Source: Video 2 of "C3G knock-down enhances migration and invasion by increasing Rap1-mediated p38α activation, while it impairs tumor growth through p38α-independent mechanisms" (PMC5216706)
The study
The authors silence C3G, an activator of the small GTPases Rap1 and R-Ras, with an shRNA in immortalized mouse embryonic fibroblasts (MEFs), with or without the kinase p38α, and test how the cells migrate and invade.

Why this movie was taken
It is one of a set of time-lapse wound healing assays comparing the four cell types. A confluent layer is scratched; the methods describe mitomycin C pre-treatment to block growth and serum-free medium for MEFs. Single phase-contrast view, no fluorescent marker. The printed clock ends at 2 days; 193 frames, so about 15 min apart if evenly spaced. Scale bar 250 µm.

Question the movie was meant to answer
How do cells of this genotype behave at the wound border and in the gap, individually and relative to their neighbours, over time?

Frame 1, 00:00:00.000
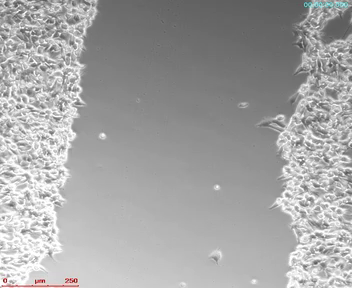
These are immortalized mouse embryonic fibroblasts, packed into a confluent layer and scratched to open a cell-free gap. Fibroblasts lack the tight epithelial junctions that make a sheet move as one. In other work, a cell with a free edge pushes out an actin-driven lamellipodium, grips the substrate through integrins and pulls its rear forward, while contact with neighbours steers it toward open space. C3G activates Rap1 and R-Ras, which tune integrin adhesion and cell-cell contacts, so losing it could change both how fast cells move and how closely they stay together; p38α also influences migration. If the file order holds, these cells lack most C3G but keep p38α. With mitomycin C and no serum, closure should mostly reflect migration rather than division.

The wound is fresh and wide open, roughly 650-850 µm across, with the fibroblasts behind both borders still crowded and phase-bright, so thick and little spread. The response is probably just starting: a few border cells already extend thin, pointed processes into the gap, and a small group on one side reaches furthest while still touching the layer. In the gap, one isolated cell is attached and partly spread, whereas several small round bodies are probably loosely attached or dying cells left by the scratch.

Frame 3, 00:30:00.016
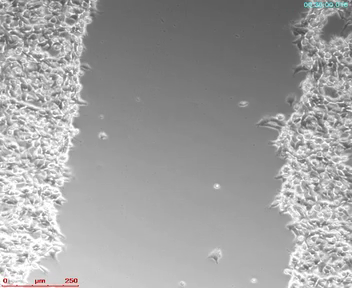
The border fibroblasts are turning their new free edge into protrusions, but the layer has barely advanced, so this half hour is mostly polarization rather than translocation. On one border, a cell now pushes a curved, flattened front past its neighbours. On the opposite border, a cell beside the leading small group shows a small fan-shaped, probably lamellipodial, extension, and several pointed processes appear just past that group. The group's own tip has hardly moved, so an early lead does not yet mean faster migration. Protrusion starts cell by cell along both margins, fitting weakly coupled fibroblasts, though this alone cannot be credited to C3G loss.

In the gap, the round body nearest the border became irregular within about 15 min. It may be a live cell beginning to attach, or a dying cell blebbing; whether it flattens will tell. The isolated spread cell stays put, showing that adhesion alone does not produce net movement.

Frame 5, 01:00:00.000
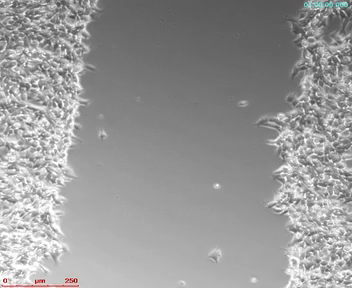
The border fibroblasts are now extending toward open space at more points along both margins, as protrusion spreads from a few early cells to many. Pointed processes lengthen by roughly 10-20 µm at several sites, while the leading small group gains only a few micrometres and stays attached to the layer. Actin-driven extension with new integrin adhesions probably underlies this, but most cell bodies have not followed, so reach still exceeds translocation.

Behind the border, cells have also begun filling small openings within the layer: mostly in the last 15 min, one closes and a larger one narrows as cells reach across it. Interior cells can therefore respond to local free space too, probably by spreading as well as moving.

The irregular body in the gap has grown pointed extensions and lost some phase brightness, favouring a live, attaching cell over a blebbing one. The isolated spread cell and the remaining round bodies barely change. None of this yet distinguishes an effect of C3G loss.

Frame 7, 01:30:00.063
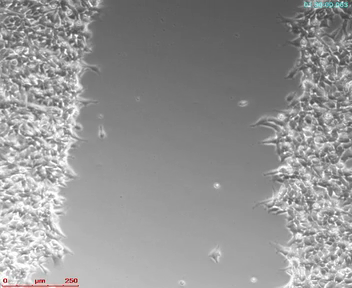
The border fibroblasts are now committing to a leading direction: many have drawn their protrusions into long, tapered processes aimed across the wound. Over half an hour the longest tips gain roughly 25-40 µm, whereas the general margin hardly moves. That points to actin-driven extension, stabilised by new adhesions, rather than pulling of whole cell bodies. A few cells on the border facing the leading group may be starting to follow, since a darker, flattened part now lies beyond the margin and stays joined to the layer by a narrow stalk.

The early leading group gains only about 15 µm while neighbouring cells catch up, so early reach has not meant faster advance. Tips advance unevenly, and no cell has visibly detached.

The attaching cell in the gap has become elongated with one main process, strengthening the view that it is alive. It points along the wound rather than across it, as might be expected without neighbours to steer it. The isolated spread cell still changes shape without travelling.

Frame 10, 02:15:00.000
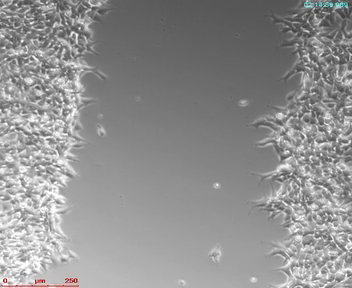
The border fibroblasts are starting to bring flattened cell bodies into the wound behind their leading processes. On the border with the early leading group, cells farther along that margin have pushed darker, better-spread parts beyond the layer, and one cell on the opposite border has advanced about 25-30 µm. All stay joined to the layer. Actin-driven extension and new adhesions probably provide the grip, with contraction beginning to draw the bodies forward; spreading alone could explain part of it.

Speed varies from cell to cell. The longest tips gain roughly 30-40 µm in 45 min, but the early leading group gains only about 10 µm and some processes stall. One leading process has forked, its newer branch reaching farthest, so that cell is probably still testing directions.

The attaching cell in the gap has shortened its main process and swivelled without clearly travelling, so its elongation was not yet stable polarity. The isolated spread cell also stays put. Nothing here isolates an effect of C3G loss.

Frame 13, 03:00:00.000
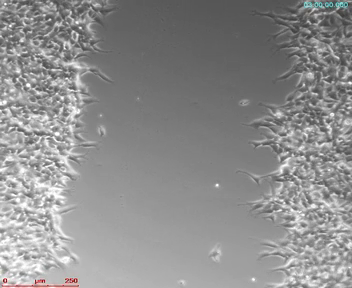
The border fibroblasts continue a protrusion-led advance, and at least one is resolving a choice of direction. The cell with the forked leading process has lengthened its farther branch by roughly 50 µm in 45 min, gaining in every interval, while the other branch is now a short corner of the cell body. Its thickest part has shifted only about 10-15 µm, on a narrow stalk still joined to the layer. Probably actin assembly and new adhesions concentrated in the winning branch, with the rear attachments yet to release.

Other tips on both borders gain about 20-50 µm. Several bodies look flatter and longer beyond the margin, but the dense layer behind barely advances, so reach still outpaces translocation. The cells radiate as separate spikes rather than a shared front, fitting weak coupling, which is also usual for fibroblasts with C3G.

In the gap, the attaching cell and the isolated spread cell stay put. The round bodies look smaller and sharper only because focus shifted in the last frame.

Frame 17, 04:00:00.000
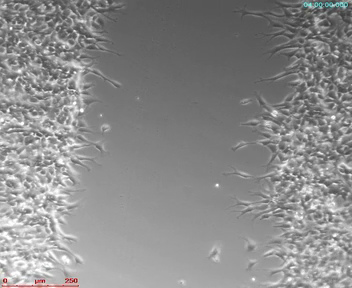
The border fibroblasts have moved from reaching to travelling: cell bodies now follow their leading processes, and the first cells lose visible contact with the layer. The previously forked cell gained about 45 µm at its tip, and its thick part advanced about as far. Its old corner was absorbed as the cell straightened, leaving a thin rear strand, and its front has forked again, so steering continues. A neighbour moved similarly, its thick part drawing forward on a lengthening tail.

Farther along the same border, two cells now lie apart in the gap. One crept forward about 50 µm over the hour while its rear link thinned, then appears separate and more compact, as expected if its rear adhesions released and contraction pulled in the tail. Such departures show weak coupling. They would fit C3G loss, but fibroblasts often do this anyway.

The attaching cell beside the opposite border has partly rounded up, so its grip was not stable, while the isolated spread cell stays put.

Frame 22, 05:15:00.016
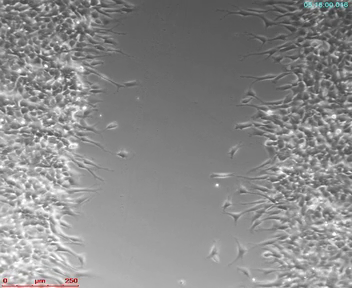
The wound border is breaking up into single cells and head-to-tail pairs, as pioneers travel and the cells behind extend into the space they leave. One fibroblast crept roughly 60 µm in 75 min while its tail thinned, then became compact as it pulled away, probably through rear-adhesion release and contraction. A follower's long process now reaches almost to it. The previously forked cell on the opposite border also separated early, then elongated, its tip gaining about 40 µm. Elsewhere a leader gained about 50 µm with a second cell close behind, so followers may be guided by brief contacts or simply by free space.

At the same border as that first pioneer, one elongated cell withdraws its process within 15 min, is round at 5:00 and looks two-lobed at 5:15. That is probably a mitosis, despite the mitomycin C described in the methods, though death or detachment is not yet excluded.

Release does not guarantee persistence: one freed cell contracted and turned obliquely, hardly advancing. The attaching cell has re-elongated and shifted about 25 µm away from its border, perhaps repelled as a neighbour's process approached; its earlier rounding was temporary. The isolated spread cell still stays put. This looser, individual advance would fit C3G loss, but needs the control for comparison.

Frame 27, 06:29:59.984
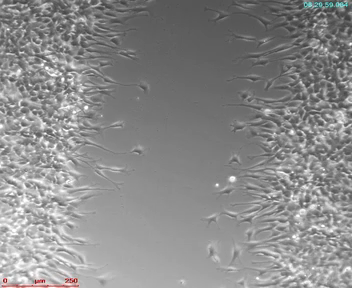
The fibroblasts keep advancing as single cells and loose chains, and contact between leader and follower now lasts. On the border facing the previously forked cell, two leaders each travel about 40-50 µm in 75 min while a follower's thin process extends to, or nearly to, each leader's rear. The process may be following the leader, but both cells could simply be heading for free space. Other tips there gain about 60 µm. On the other border, several bodies catch up with their processes, one moving roughly 65-75 µm while its tip gains about 40 µm, so contraction and rear release probably now pace much of the travel.

The previously forked, separated cell stalls, then within about 15 min draws back toward its rear as a bright sphere. Rapid loss of adhesion could mean entry into mitosis, detachment or death; later shape will tell. Mitosis gains support from two border cells: the one that looked two-lobed in the last note re-spreads by about 5:45, and another rounds at 5:30 and is no longer round by about 6:15.

The isolated spread cell still stays put, but now shows two dark bodies side by side. It is probably two touching cells, and this movie does not show whether they were always two. Attributing this loose advance to C3G loss still needs the control.

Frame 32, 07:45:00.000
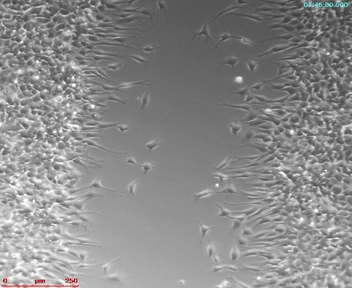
The fibroblasts are scattering further into the gap, and at least one has now clearly divided there. The sphere formed by the retracted cell becomes two-lobed within about half an hour, then gives way to flattened, elongating cell material. That favours mitosis and daughter re-spreading over death, and suggests the mitomycin C block is incomplete. Farther along that border, another elongated cell rounds up within about 15-30 min; only its later shape will show whether it divides.

On the opposite border, my earlier reading that leader-follower contact lasts was too strong: both leaders separate within about 45 min. One then travels about 50 µm diagonally, while the other turns and drifts along the wound, probably because no neighbour steers it. Nearby cells leave the margin too, one moving roughly 100 µm. Elsewhere new head-to-tail pairs form, so contacts are transient.

By about 8 h the wild-type movie shows mostly border fans still attached to the layer and only a handful of loose cells, several of them present from the start, if its frames are also 15 min apart. Here roughly fifteen cells lie loose. Weaker cohesion after C3G loss would fit this difference, but with one field of each it remains a comparison, not proof.

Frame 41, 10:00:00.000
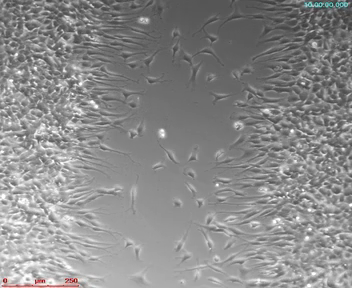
The fibroblasts are now filling the gap by dividing as well as migrating. The cell that had just rounded up splits into two small flattened cells by about 09:00. Nearby, the leading cell of a head-to-tail pair is round by 08:15, two-lobed by 08:30, then gives two cells roughly 75 µm apart by 10:00. On the opposite border, a chain's leader rounds and becomes two-lobed within about 30 min, and a detached pioneer is two-lobed now. Mitotic cells loosen their adhesions and stiffen their cortex, so each division probably interrupts crawling until the daughters re-spread. My early expectation that closure would mostly reflect migration now needs correcting: mitomycin C, if these cells received it, left many able to divide.

Between divisions, pioneers from the two borders meet, or nearly meet, within the gap, as thin processes cross what remains between them. The touching pair that sat for hours as one isolated spread cell also parts after about 09:00; one cell lengthens and draws away while the other stays compact. It does so only once migrating neighbours reach it, perhaps because contact gives it a direction. Border tips gain about 50 µm in places while the dense layer lags. This looks like scattered seeding of the gap.

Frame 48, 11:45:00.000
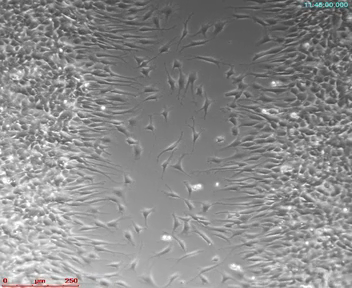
The fibroblasts continue to seed the gap through repeated crawling and division. The two-lobed pioneer from the last note has become two small cells, which flatten and draw about 60 µm apart by now, so mitosis pauses spreading only briefly. Three more cells in the gap and near its margin are spheres at 11:30 and two-lobed at 11:45. That fits loss of most adhesion, then cytokinesis, and makes death an unlikely reading for these bodies. Division now clearly adds to gap filling.

Where pioneers from both borders have met, several cells lie nearly parallel and have shifted along the wound toward its emptier part, some by about 80 µm. They may have turned away after contact, redirecting Rac-driven protrusion into free space. They stay separate rather than building a sheet.

Border processes lengthen only modestly, and the dense layer still lags. Scattered single cells fit weak cohesion after C3G loss, but could be ordinary for these MEFs.

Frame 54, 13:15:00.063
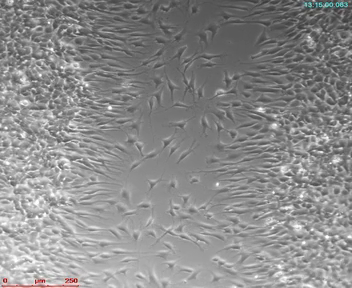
The fibroblasts keep populating the gap by division, and the newborn cells return to a crawling shape quickly. At least two of the three two-lobed cells from the last note give way to small flattened cells within about 30 min, supporting successful cytokinesis and rapid re-adhesion. In the group of pioneers lying parallel near the middle, another cell is round at 12:00, two-lobed at 12:15 and flattened by 12:30. A bright, irregular cell near one border also flattens and elongates, so rounding here is again temporary.

The gap is bridged mainly by separate cells whose processes touch or converge. Near that border several point toward a common spot, perhaps through transient contacts. Meanwhile one long border process nearby holds its tip almost in place, so local advance has stalled while the gap behind the pioneers is seeded by others. An upper pocket stays empty, showing that free space alone does not ensure prompt filling. This patchy, noncohesive filling still cannot be assigned to C3G loss without the control.

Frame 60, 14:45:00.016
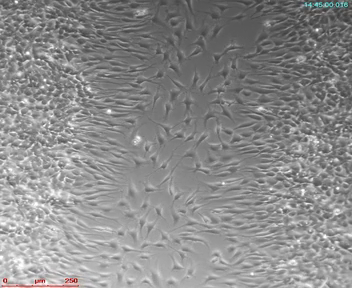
The fibroblasts are now adding cells both in the gap and within the elongated ranks behind its borders, so division supports the advance as well as seeding the open centre. At least five cells round up and become two-lobed or give paired cells, usually flattening within 30-45 min. Two do so in succession side by side near one border, and another among the ranks of the opposite border. Lower density may be relieving contact inhibition of growth, but some mitoses also appear farther back. A few small bright bodies stay round throughout, and these are more likely dead or loosely attached cells.

The cell whose long process roofed the upper pocket becomes a sphere by 14:30, apparently withdraws that process, then looks two-lobed. The pocket meanwhile narrows as cells from below extend across it, so its emptiness was only a delay. Star- and spindle-shaped cells now span the middle more evenly, touching through thin processes without forming a sheet, while the dense layers still lag.

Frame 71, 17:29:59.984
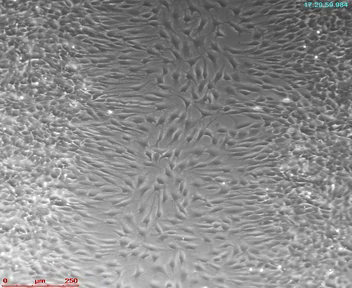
The fibroblasts have turned scattered seeding into near-continuous coverage, with the ranks from both borders closing on the cells already in the middle. Rank tips move inward by very roughly 30-70 µm in places, while central cells become more numerous and many lie along or obliquely to the wound. Contact guidance and lack of room ahead may be turning them, since the ranks beside them still point across.

Division keeps supplying cells among the ranks. Near one border, a two-lobed cell and a rounded neighbour at 15:15 are no longer bright by 15:45. Farther along, two adjacent cells are bright, at least one two-lobed, at 16:00-16:30, then flattened by 17:00. This rapid return fits cytokinesis and re-adhesion.

The upper pocket shrinks to roughly 100 × 60 µm as cells enter it, while another opening persists near the same border. Cells therefore close space piecemeal, without sealing into a sheet. This remains compatible with weak cohesion after C3G loss, but also with ordinary MEF behaviour.

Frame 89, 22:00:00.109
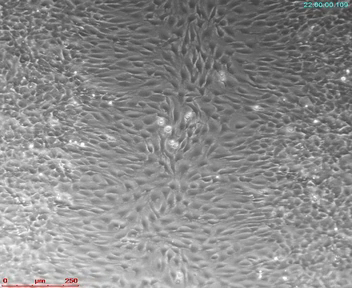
The fibroblasts have now closed nearly all the open space, and the wound centre is changing from a place to invade into a crowded seam. The upper pocket and the opening near the same border are covered by about 22:00, as cells spread and move in. The ranks still point across the wound, but central cells lie along it in the upper half of the seam, in a band narrowed in places to roughly 150 µm; in the lower half they are mostly oblique or mixed. Probably opposing ranks leave these cells room to elongate only along the seam. Many rank cells look shorter and broader, as expected when contact on all sides limits directed protrusion.

Crowding has not stopped division. One or two rounded cells stand out around 19:00, 19:45 and 20:30 and are no longer bright 45 min later, fitting mitosis and re-spreading. Four bright, rounded cells now cluster near the seam; they are probably mitotic, though two may be sisters. The scattered pioneers thus end in continuous coverage, so weak cohesion did not prevent closure.

In the wild-type movie the cells that meet in the middle keep lying across the wound, so this seam is not an inevitable result of closure. Pioneers that arrived and divided in the open gap may have built it here.

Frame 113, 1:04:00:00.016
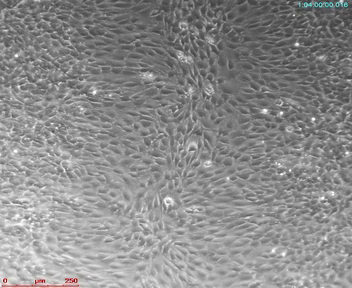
The fibroblasts have shifted from closing the wound to packing and dividing within it. The seam no longer contains a few long cells with space between them. Smaller, shorter cells are crowded there, many still lying along the wound, as repeated division would produce. The facing ranks keep their across-wound alignment in places, but many of their cells are now shorter and more polygonal, probably because contact on all sides suppresses a dominant leading process.

The four rounded cells from the last note are no longer bright by 23:00, supporting mitosis. New ones appear every hour, mostly in or beside the seam, and about eight, some paired, are visible now. Since this crowded zone still divides, my suggestion that lower density relieves growth inhibition is incomplete. Perhaps pioneer descendants committed to another cycle while space was available. Small bright bodies on one rank persist and shift little, fitting dead cells or debris. None of this identifies a C3G effect.

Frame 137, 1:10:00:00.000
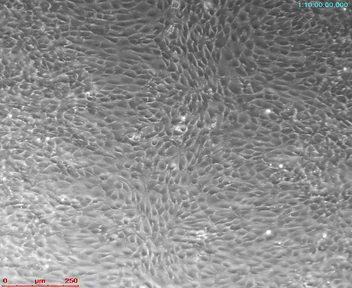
The fibroblasts have nothing left to invade and keep packing the repaired area, with mitosis still concentrated in and beside the seam. The bright, rounded cells from the last note no longer stand out an hour later, and new ones appear at every hour through day 1, 10:00, with no steady decline. One spot in mid-seam shows how dense these divisions are. A cell that is round at 05:00 changes shape and is flat by about 05:30, a neighbour is round then and irregular by 05:45, and two further adjacent cells round together at 06:00 and are each two-lobed at 06:15. Such closely timed neighbours are probably sisters of an earlier division, still nearly in step.

Around mid-seam the cells are now smaller and more polygonal, while farther along both arms they stay elongated along or obliquely to the wound. Probably daughters insert where their neighbours yield, and crowding replaces persistent crawling with small local rearrangements.

S phase through mitosis usually takes about 10 hours, so many of these cells probably began S phase near closure. My idea of cycles committed in open space thus becomes strained; weak contact inhibition after immortalization is an alternative. Nothing here isolates a C3G effect.

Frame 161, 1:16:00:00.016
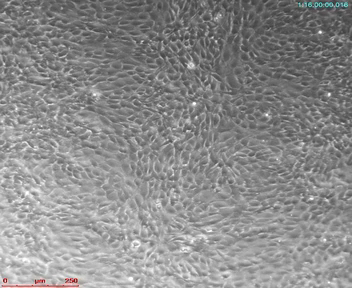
The fibroblasts keep packing the repaired layer by division, which now spreads somewhat into the neighbouring ranks. Several cells round up at each hour from 11:00 to 14:00, including a small group in one rank beside the seam at 12:00. Fewer stand out at exactly 15:00 or 16:00, but between those hours about seven to nine rounded cells are strung along the seam at 15:15 and 15:45. Division therefore fluctuates from one quarter-hour to the next without a clear decline. Most rounded cells are gone an hour later, consistent with brief mitoses and re-spreading. Crowding and ageing medium have not visibly restrained the cycle so far.

As daughters insert, cells in the upper seam become smaller and more polygonal, and the lower seam loses its sharp band of elongated cells. Some mid-seam cells still lie along the wound, so the old alignment is blurring rather than erased. A few broad, flat cells persist beside the upper seam; they may be mitomycin-damaged cells that cannot divide. None of this late behaviour isolates C3G's role.

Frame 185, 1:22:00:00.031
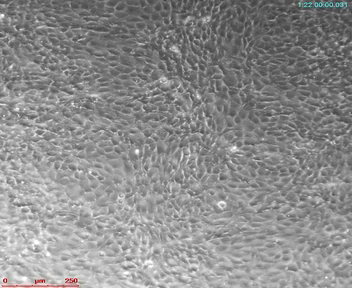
The fibroblasts remain confluent and keep dividing in the repaired area, so crowding has not stopped their cycle. A cluster rounds up in the middle of the seam at 17:00, only a few scattered cells do so at the hours from 18:00 to 21:00, and at 22:00 a ring-like rounded cell and a closely joined pair stand out in the lower part, with more bright cells along the upper seam. Most are gone an hour later, fitting brief mitoses. The rate still fluctuates; any late decline is too small to separate from that. Weak contact inhibition after immortalization remains a plausible reason.

Daughters probably squeeze in by small local shifts, and the seam blends further into its flanking ranks, though cells in its upper part still lie along the wound. Broad, flat cells persist there, compatible with a non-dividing, mitomycin-damaged minority. Several compact bright bodies stay round for hours, too long for ordinary mitosis, so they are probably dead cells or debris. This tells little about C3G.

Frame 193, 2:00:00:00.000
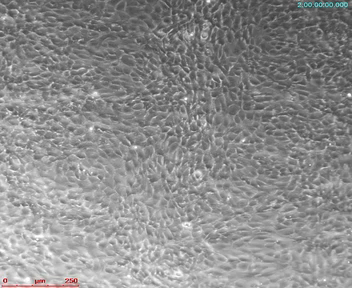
The fibroblasts end the movie as a confluent layer that still divides. With frames 15 min apart, single mitoses can be followed again. The ring-like cell in the lower seam becomes brighter and irregular by 22:15 and is no longer rounded by 22:45, and the joined pair is gone by 22:15, fitting cytokinesis and daughter re-spreading. Two neighbouring cells are bright at 23:15 but not at 23:45. Another rounds by 23:45 and looks two-lobed now, and a fresh ring has appeared nearby. By contrast, one compact bright body persists throughout, supporting death or debris.

Neighbouring cells barely travel, so they probably yield locally as daughters insert, and the upper seam still keeps some along-wound alignment.

Overall, these cells left the border singly or in transient chains, seeded the gap, divided there and closed it by about 22 h. The wild-type movie also shows spiky borders, some loose cells and divisions, so those are ordinary for these MEFs. What differs here is degree: more pioneers leave, the gap shrinks faster, and the cells that meet form an along-wound seam. That fits weakened cohesion or faster migration after C3G loss, but there is one field of each, and division confounds closure time as a measure of migration.

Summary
A scratch gives crowded fibroblasts a free edge. Known biology suggests that actin-driven protrusion, integrin adhesion and rear release then carry them forward. Here, border cells polarized one by one during the first 3 h, extending long processes before their bodies moved. By 4 h bodies followed and the first cells detached. From 5 to 10 h, single cells and short-lived head-to-tail pairs scattered into the gap, while the dense layers lagged behind.

From about 5 h at the border, and clearly from 6:30-8 h in the gap, cells rounded, became two-lobed and gave flattened daughters, often within 30-45 min, so division joined migration despite the mitomycin C described in the methods. Pioneers from both borders met around 10 h, many then turning along the wound. Coverage was near-continuous by 17:30 and nearly complete by about 22 h. Afterwards the cells stopped travelling far but kept dividing without a clear decline, becoming smaller and more polygonal in a seam whose along-wound alignment blurred without vanishing by 48 h.

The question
The movie answers the descriptive question clearly: these cells invade individually and in loose, transient chains, not as a cohesive sheet. Separate spikes appear at 3 h, detached cells at 4-8 h, and scattered pioneers ahead of elongated ranks at 10 h; 22 h shows near-complete closure.

The companion movies partly answer what the genotype does. Wild-type cells also advance as spikes and divide, but fewer leave the border: at about 8 h roughly fifteen cells are loose here against a handful there. Between 4 and 12 h open area falls as if each border moved about 19-23 µm/h here and about 13 µm/h in wild type. The p38α knock-out cells advance at about 8 µm/h as a flat, even front, whereas the C3G knock-down p38α knock-out cells send out many loose spindles. Both pairs thus fit less cohesive migration when C3G is reduced, in line with increased migration after C3G loss in glioblastoma cells [PMC8466177]. The limits are one field per genotype, different starting gaps and densities, file order as the only guide to identity, a wild-type clock that stops being usable after 1 h, and division in the gap. Cohesion itself is inferred from behaviour.

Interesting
1. Division in the gap and seam. Mitoses begin by about 5 h and continue to 48 h. The wild-type cells divide too, so mitomycin C failed, or was not used, beyond this genotype; growth control may also be weak. The divisions are near-certain; the cause is not. EdU labelling, a mitomycin C dose series and lineage tracking, repeated across genotypes, would separate division from migration.

2. A seam aligned across the ranks' direction. Where the fronts met, cells in the upper seam lie along the wound from about 20 h, and traces last to 48 h; the lower seam is more mixed. In the wild-type and C3G knock-down p38α knock-out movies the centre stays aligned across the wound. Early pioneers dividing in the open gap, contact repulsion (known in embryonic fibroblasts [PMC4761371]), crowding or deposited matrix could explain this. The alignment is measured, the mechanism a guess. Fibronectin staining, Rac or contractility inhibitors and blocking division could distinguish these.

3. Brief leader-follower pairing. Followers' processes reach toward leaders' rears, but pairs often separate within about an hour. Transient N-cadherin contacts or matrix trails might guide followers; shared free space could suffice. I am moderately sure of pairing, unsure of guidance. Tracking against randomized paths, with N-cadherin blockade or C3G re-expression, would test it.

